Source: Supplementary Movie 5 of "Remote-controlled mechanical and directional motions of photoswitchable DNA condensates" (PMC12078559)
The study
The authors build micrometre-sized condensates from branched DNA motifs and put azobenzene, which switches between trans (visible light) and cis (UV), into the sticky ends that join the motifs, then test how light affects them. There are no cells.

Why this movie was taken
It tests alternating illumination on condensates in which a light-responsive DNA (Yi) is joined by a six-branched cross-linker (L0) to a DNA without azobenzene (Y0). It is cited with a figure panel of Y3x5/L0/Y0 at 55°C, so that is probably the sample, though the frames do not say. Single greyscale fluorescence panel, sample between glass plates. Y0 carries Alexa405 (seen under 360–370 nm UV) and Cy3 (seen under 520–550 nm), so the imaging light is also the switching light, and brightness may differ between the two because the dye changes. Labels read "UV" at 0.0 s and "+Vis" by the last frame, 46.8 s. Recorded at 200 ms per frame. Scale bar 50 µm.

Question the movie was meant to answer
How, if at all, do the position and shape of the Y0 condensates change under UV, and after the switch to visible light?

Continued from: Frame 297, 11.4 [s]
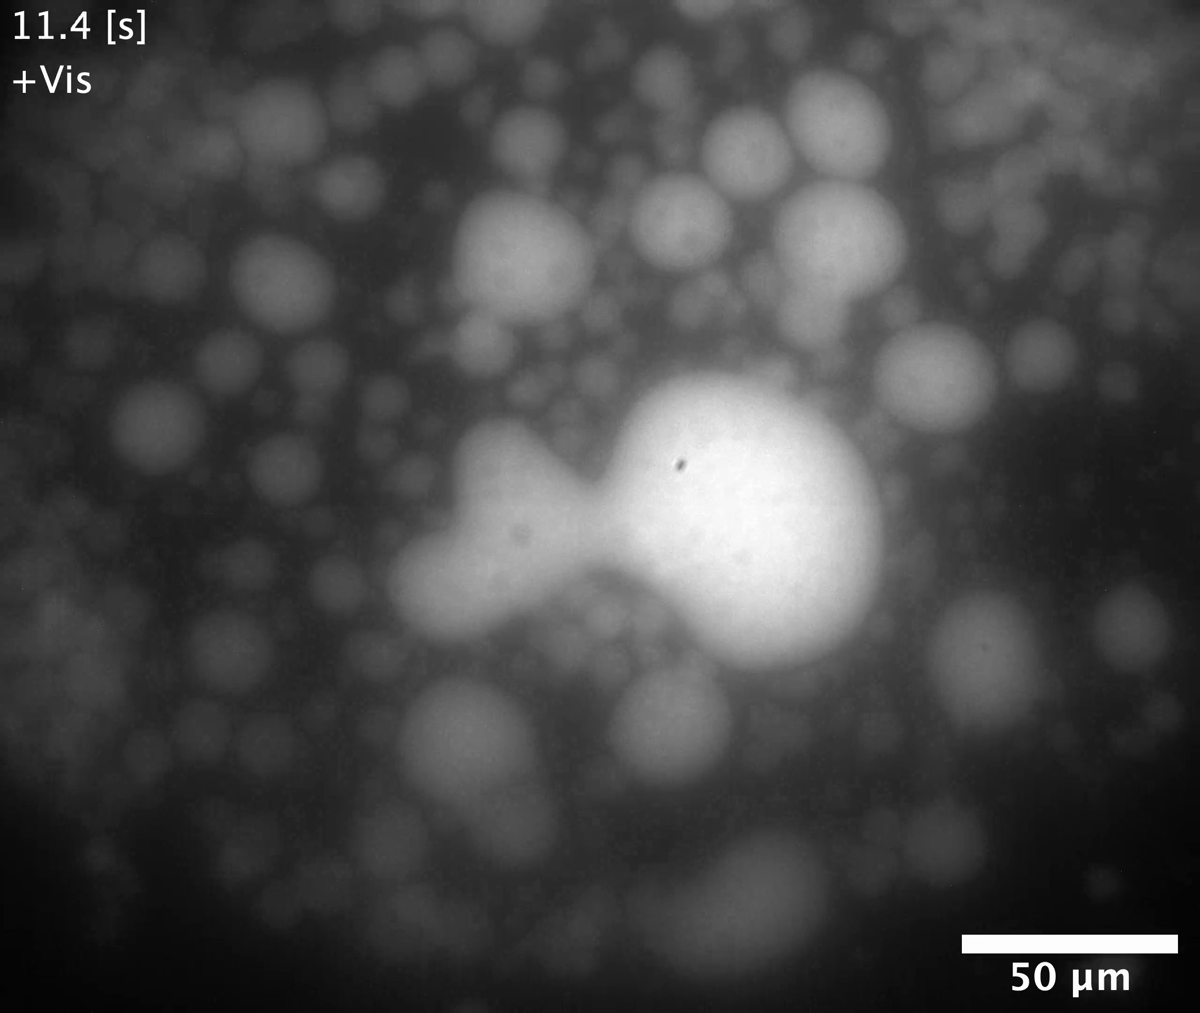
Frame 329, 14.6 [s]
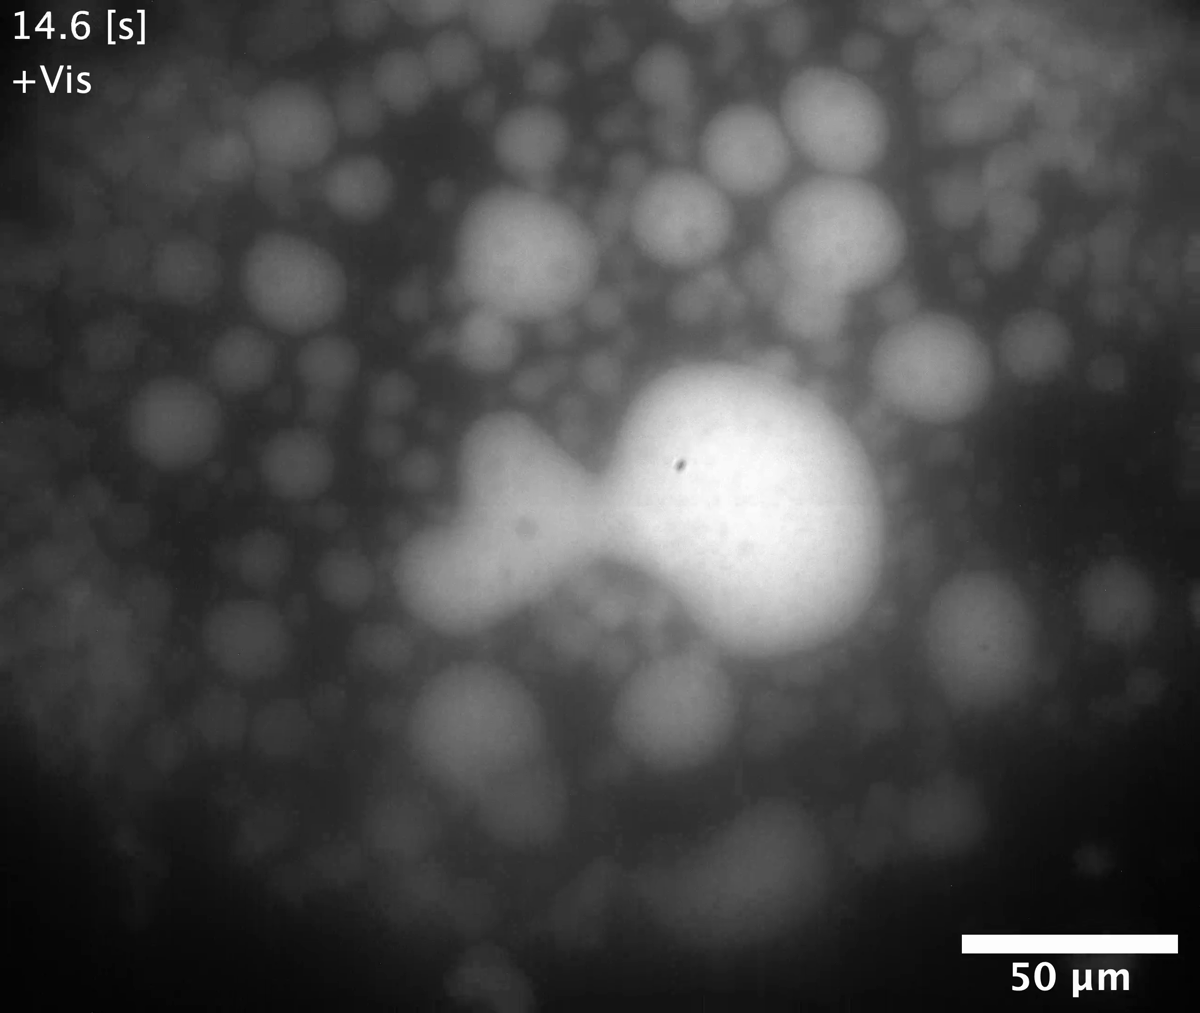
The Yi body probably keeps contracting under visible light, but the flow eases further, to about 0.7% per second. Y0 droplets on the left flank move in by about 2.5-4 µm in 3.2 s, roughly two thirds of their previous speed. The large body rises only about 2-3 µm and the upper droplets about 1 µm, well below their previous rates. Because the upper droplets have almost stopped while the lowest still rise 5-6 µm, shared drift now explains little of the vertical convergence. A further droplet is drawn into view from below, so the inward flow extends beyond the imaged area. The easing could mean that Yi is nearing a compact shape or that crowded Y0 droplets resist further approach; gelling is less likely while the flanks keep moving.

Y0 stays cohesive and mostly passive. The large body shortens by about 1 µm at most, its neck and fork persist, and neither the lower overlapping pair nor the crowded upper droplets clearly fuse.

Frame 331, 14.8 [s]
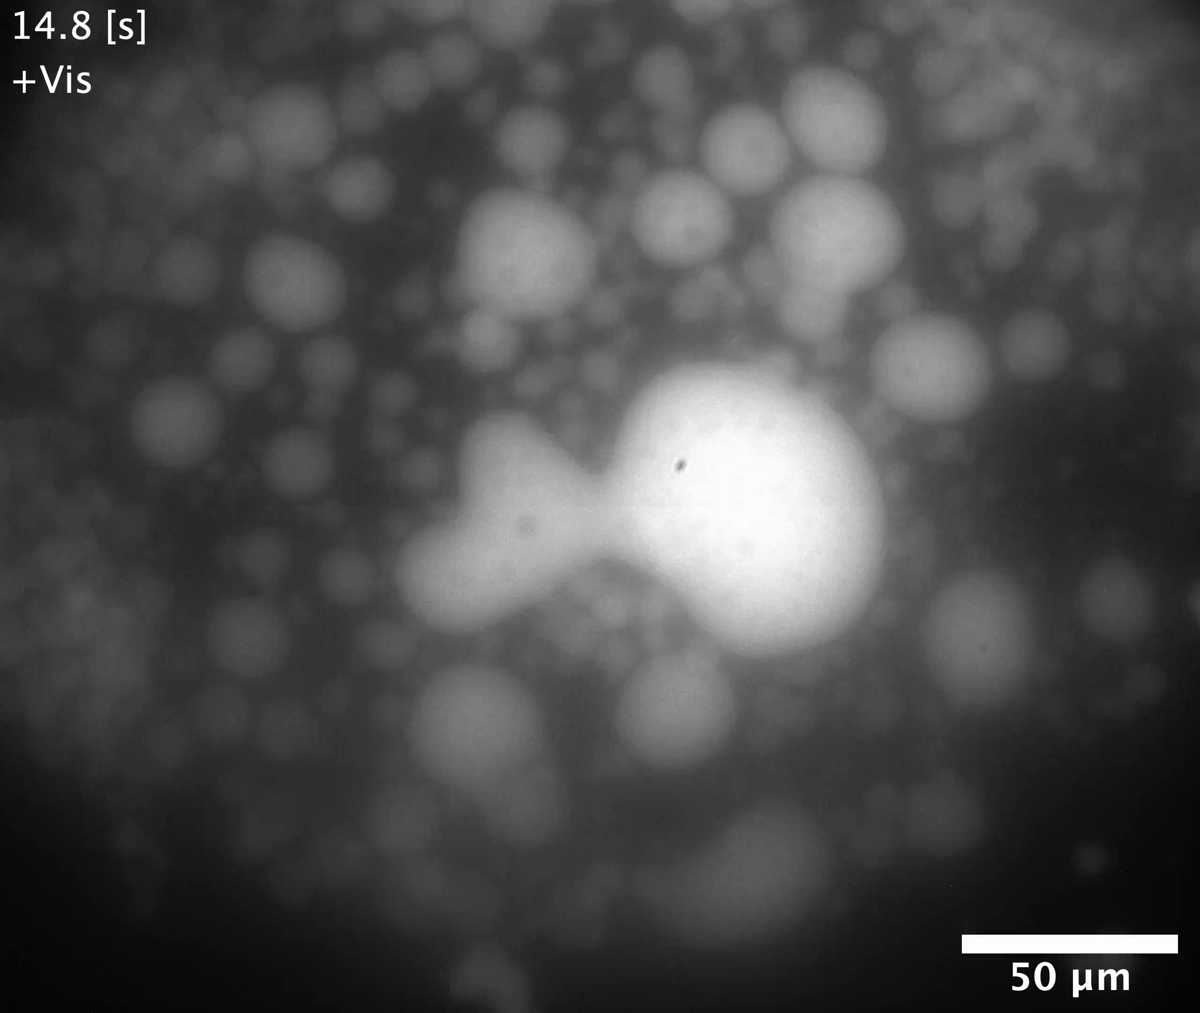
The Y0 droplets barely move in this 0.2 s. Some on the left flank and the larger droplet on the right appear to shift inward by roughly a third to half a micrometre, while the large body and the upper droplets stay put. This is near the limit of detection, but its opposing directions and size match the pace of the preceding seconds. The Yi body is therefore probably still fluid and contracting under visible light, with no sign of an abrupt stop or reversal. The interval is too short to tell whether the easing seen at 14.6 s continues.

The dye signal rises slightly around the large body, in droplets and gaps alike, so it probably reflects lamp or exposure flicker rather than Y0 condensing. Y0's neck, fork and overlapping lower pair are unchanged, because surface tension reshapes such viscous bodies far more slowly than this.

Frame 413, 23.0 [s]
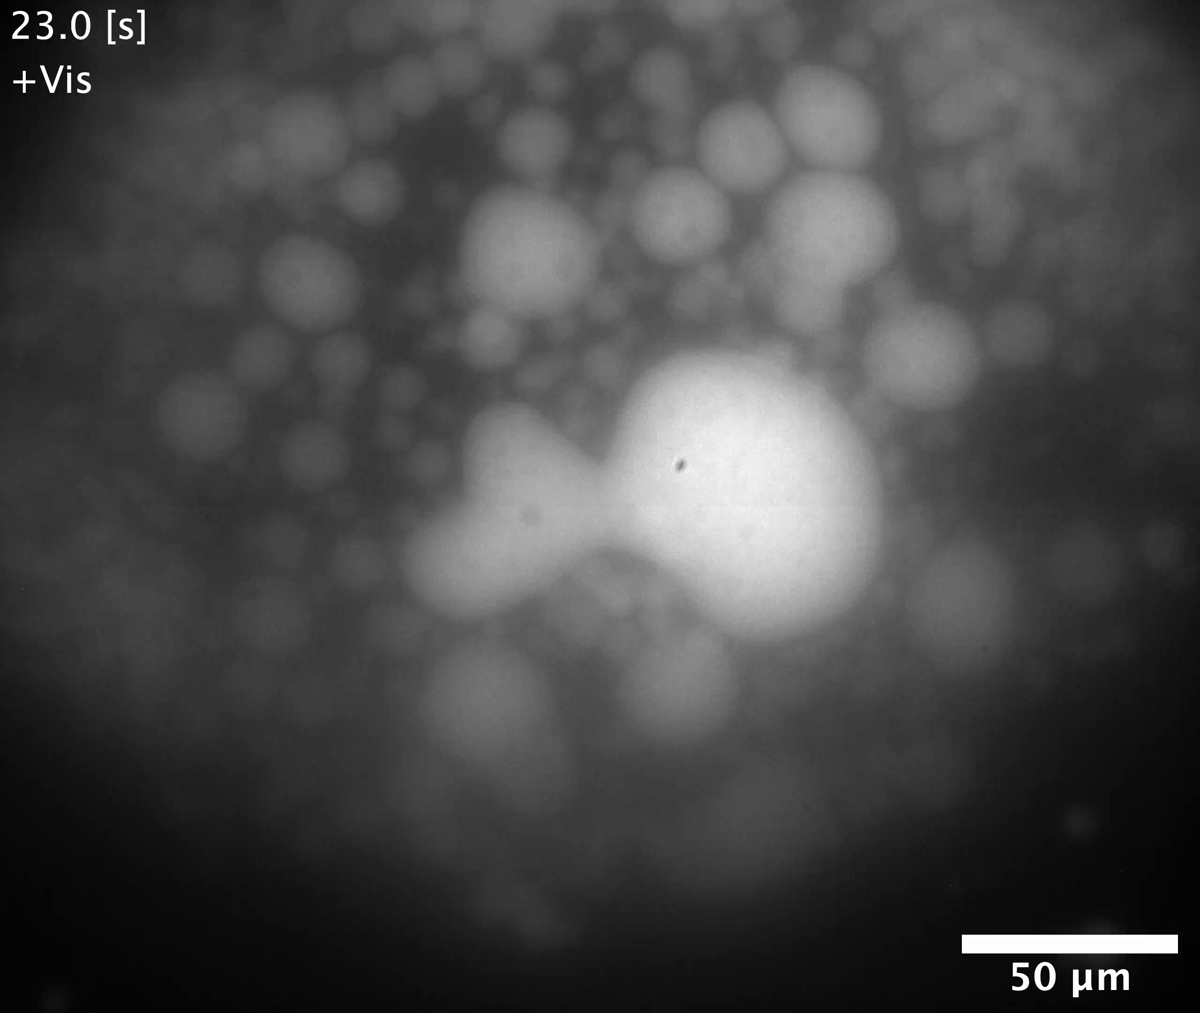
The Yi body is probably still contracting under visible light, but more slowly as it nears a compact shape. Over 8.2 s, Y0 droplets on the left flank move in by about 4-6 µm, a little over half their earlier speed. The outer right droplets move in about 4-7 µm, and another is drawn into view there. The lowest droplets rise roughly 8-11 µm, the large body about 3 µm, and the upper droplets hardly at all. The easing noted at 14.6 s therefore continues without a stop, so Yi remains fluid rather than gelled.

Lower and outer droplets dim and lose their outlines while the upper ones stay sharp. Bleaching or a uniform focus change would not do this; a thickening Yi body that lifts its margins out of focus would.

Y0 remains condensed. The large body shortens by about 2 µm, probably through its own surface tension, perhaps helped by squeezing, yet its neck and fork persist. The lower pair now blurs into one teardrop outline, which cannot be read as fusion.

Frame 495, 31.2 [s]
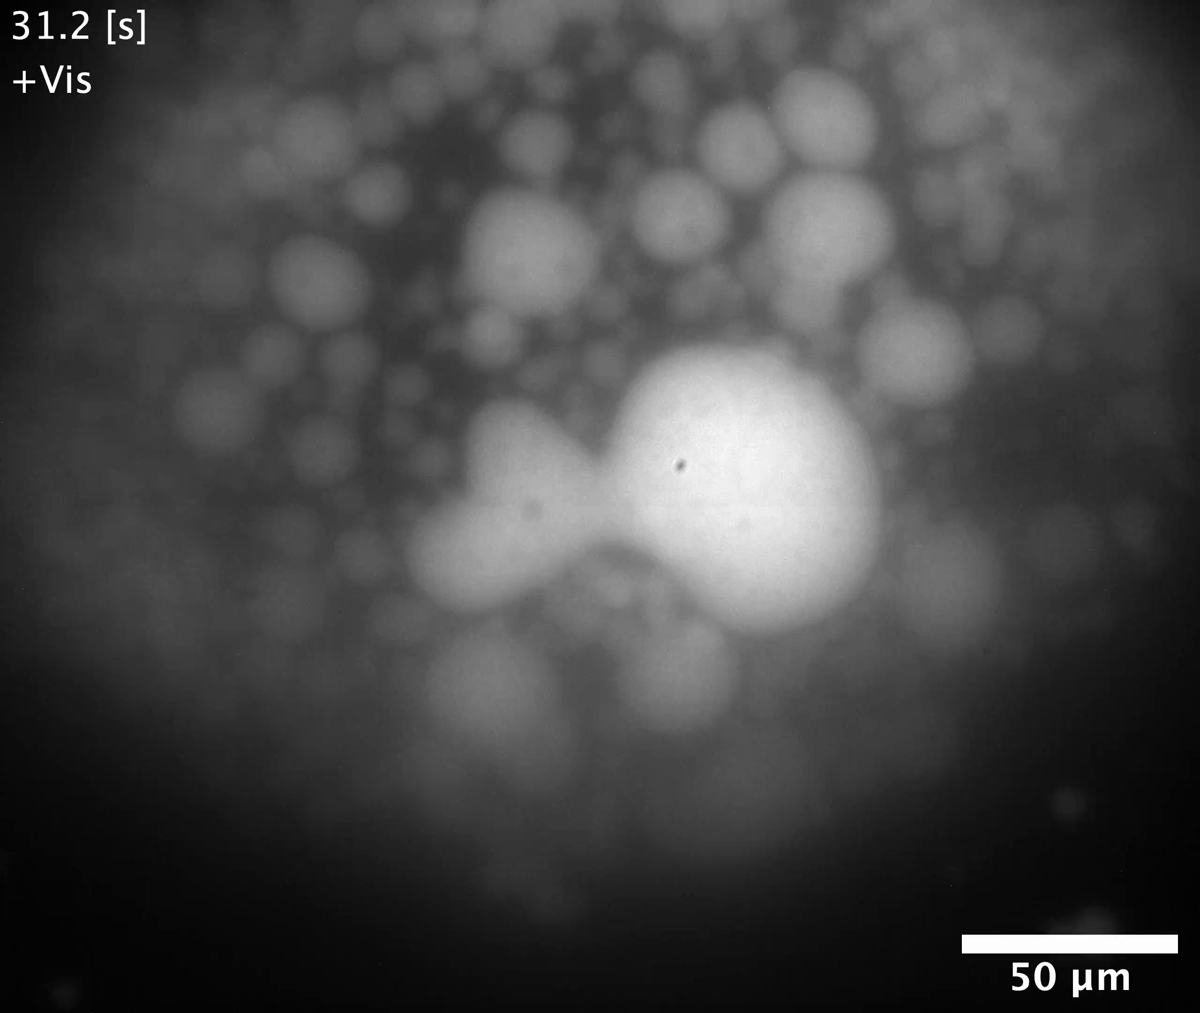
The Yi body is probably still contracting under visible light, though more slowly, as its restored bonds bring it toward a compact shape. Over 8.2 s, the left flank Y0 droplets move in by about 2-4 µm and the lower droplets rise about 3-6 µm, roughly half the previous distance for the lowest. The large body rises only 1-2 µm, and the upper droplets stay within about 1 µm. The outermost right droplets still travel about 6-8 µm inward and upward, so the margins move most and Yi remains fluid. A gradual slowdown shared by the whole field, with the margins still moving, fits a body approaching its rounded form better than gelling, which should halt the margins too.

Y0 is reshaped only slightly. Faint dark spots inside its two lobes, perhaps small inclusions, draw just under 1 µm closer, matching the whole body's shortening, while the neck and fork persist. Surface tension, perhaps with squeezing by Yi, would do this. Crowded neighbours still show no clear fusion.

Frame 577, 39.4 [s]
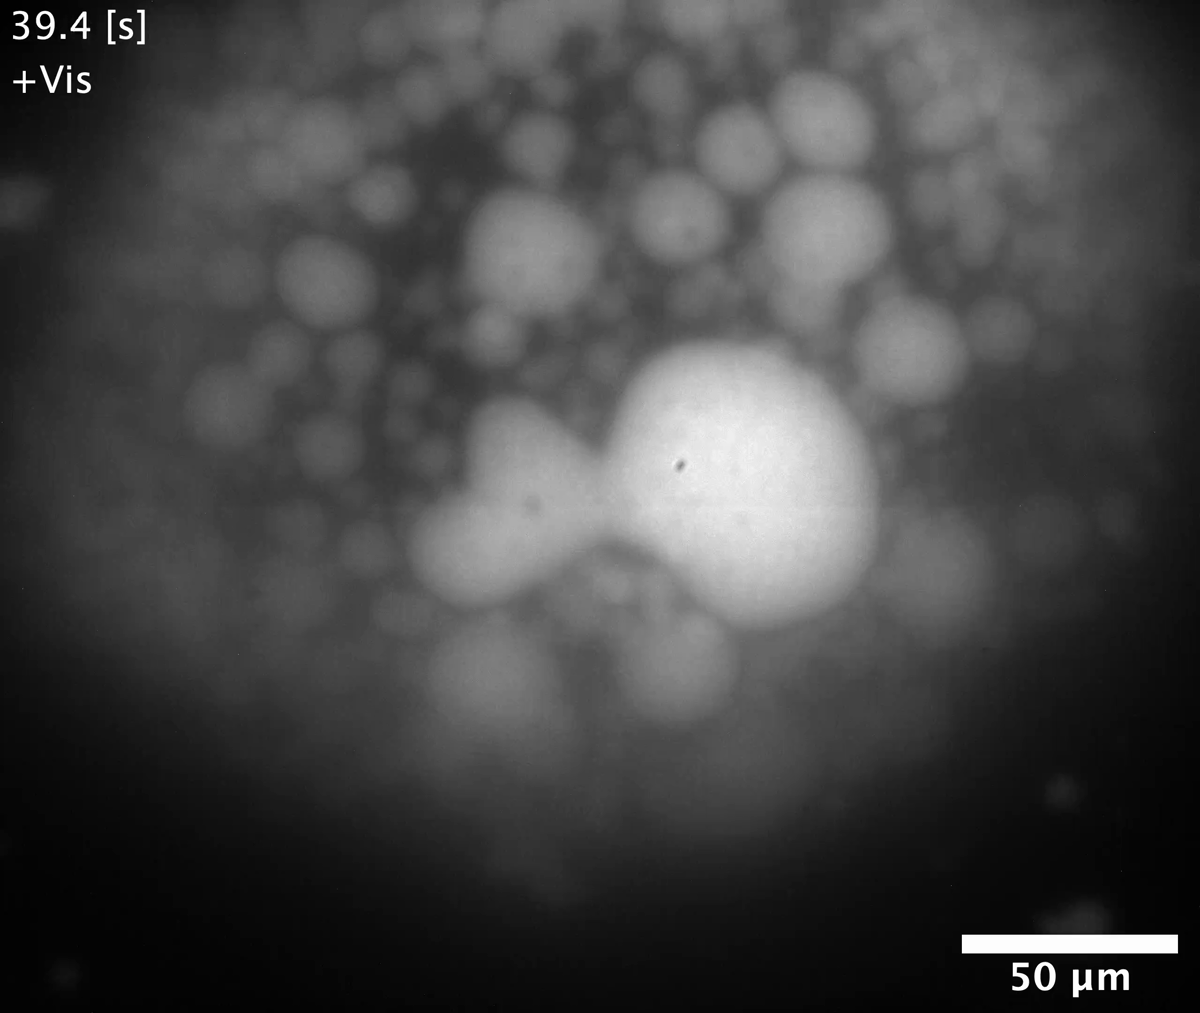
The Yi body is probably close to its compact shape under visible light, and its contraction is fading without stopping. Over 8.2 s, Y0 droplets on the left flank move in by about 1.5-2.5 µm and the lower droplets rise about 2-3 µm, less than before. The outermost right droplets still travel about 4-5 µm, while the upper droplets stay put. Continued movement at the margins supports relaxation toward a rounded form over gelling.

Small droplets beyond the haze also move: those below rise about 3-5 µm, and another enters from the upper left, heading inward. Either Yi reaches further than the haze suggests, or surrounding solution is flowing too, so convection still cannot be excluded.

The large Y0 body rises only about 1 µm. It keeps shortening very slowly: the faint spots in its two lobes come about 0.6 µm closer, much as before. Its surviving neck and fork show how slowly viscous Y0 relaxes, and crowded neighbours still do not clearly fuse.

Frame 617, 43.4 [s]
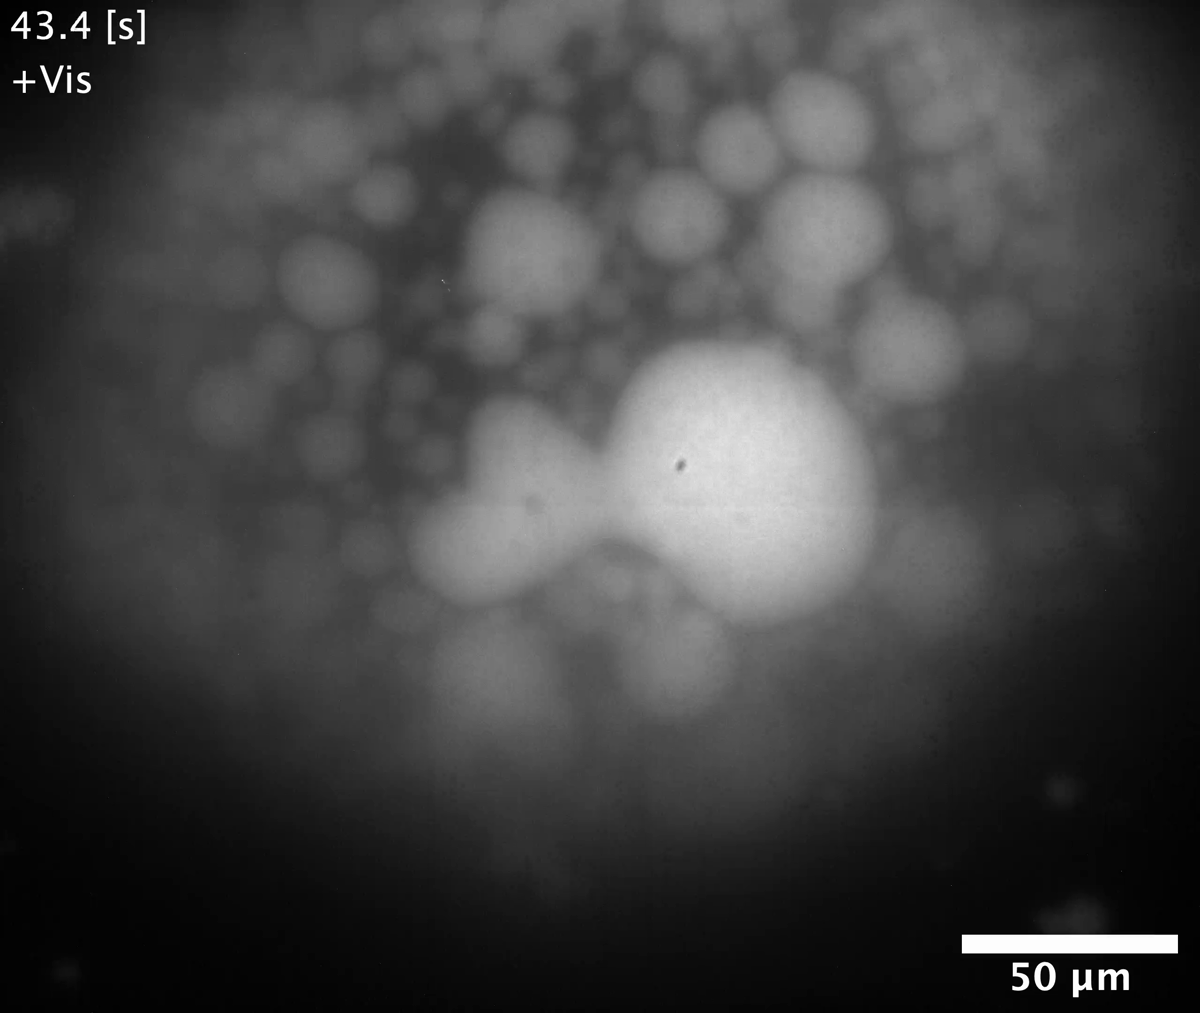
The Yi body is probably still creeping toward a compact shape under visible light, at a pace only slightly slower than before. Over 4 s, Y0 droplets on the left flank move in by about 0.5-1.5 µm, the lower droplet beside the broad lobe rises about 1-1.5 µm, and outer right droplets move in by roughly 1-2 µm. The upper droplets stay within about half a micrometre. This residual drift at the margins is what a viscous body does near the end of its relaxation; it gives no sign of abrupt gelling, although slow stiffening of Yi could add to the decline.

Beyond the haze, the droplets below have nearly stopped, while material at the upper left still comes about 3-4 µm further into view. Flow outside is therefore weakening unevenly, and its cause remains unclear.

The large Y0 body keeps its neck, fork and spacing between inclusions; its very slow shortening would be too small to resolve in 4 s. Its slight dimming, shared by its surroundings, fits bleaching rather than dissolution.

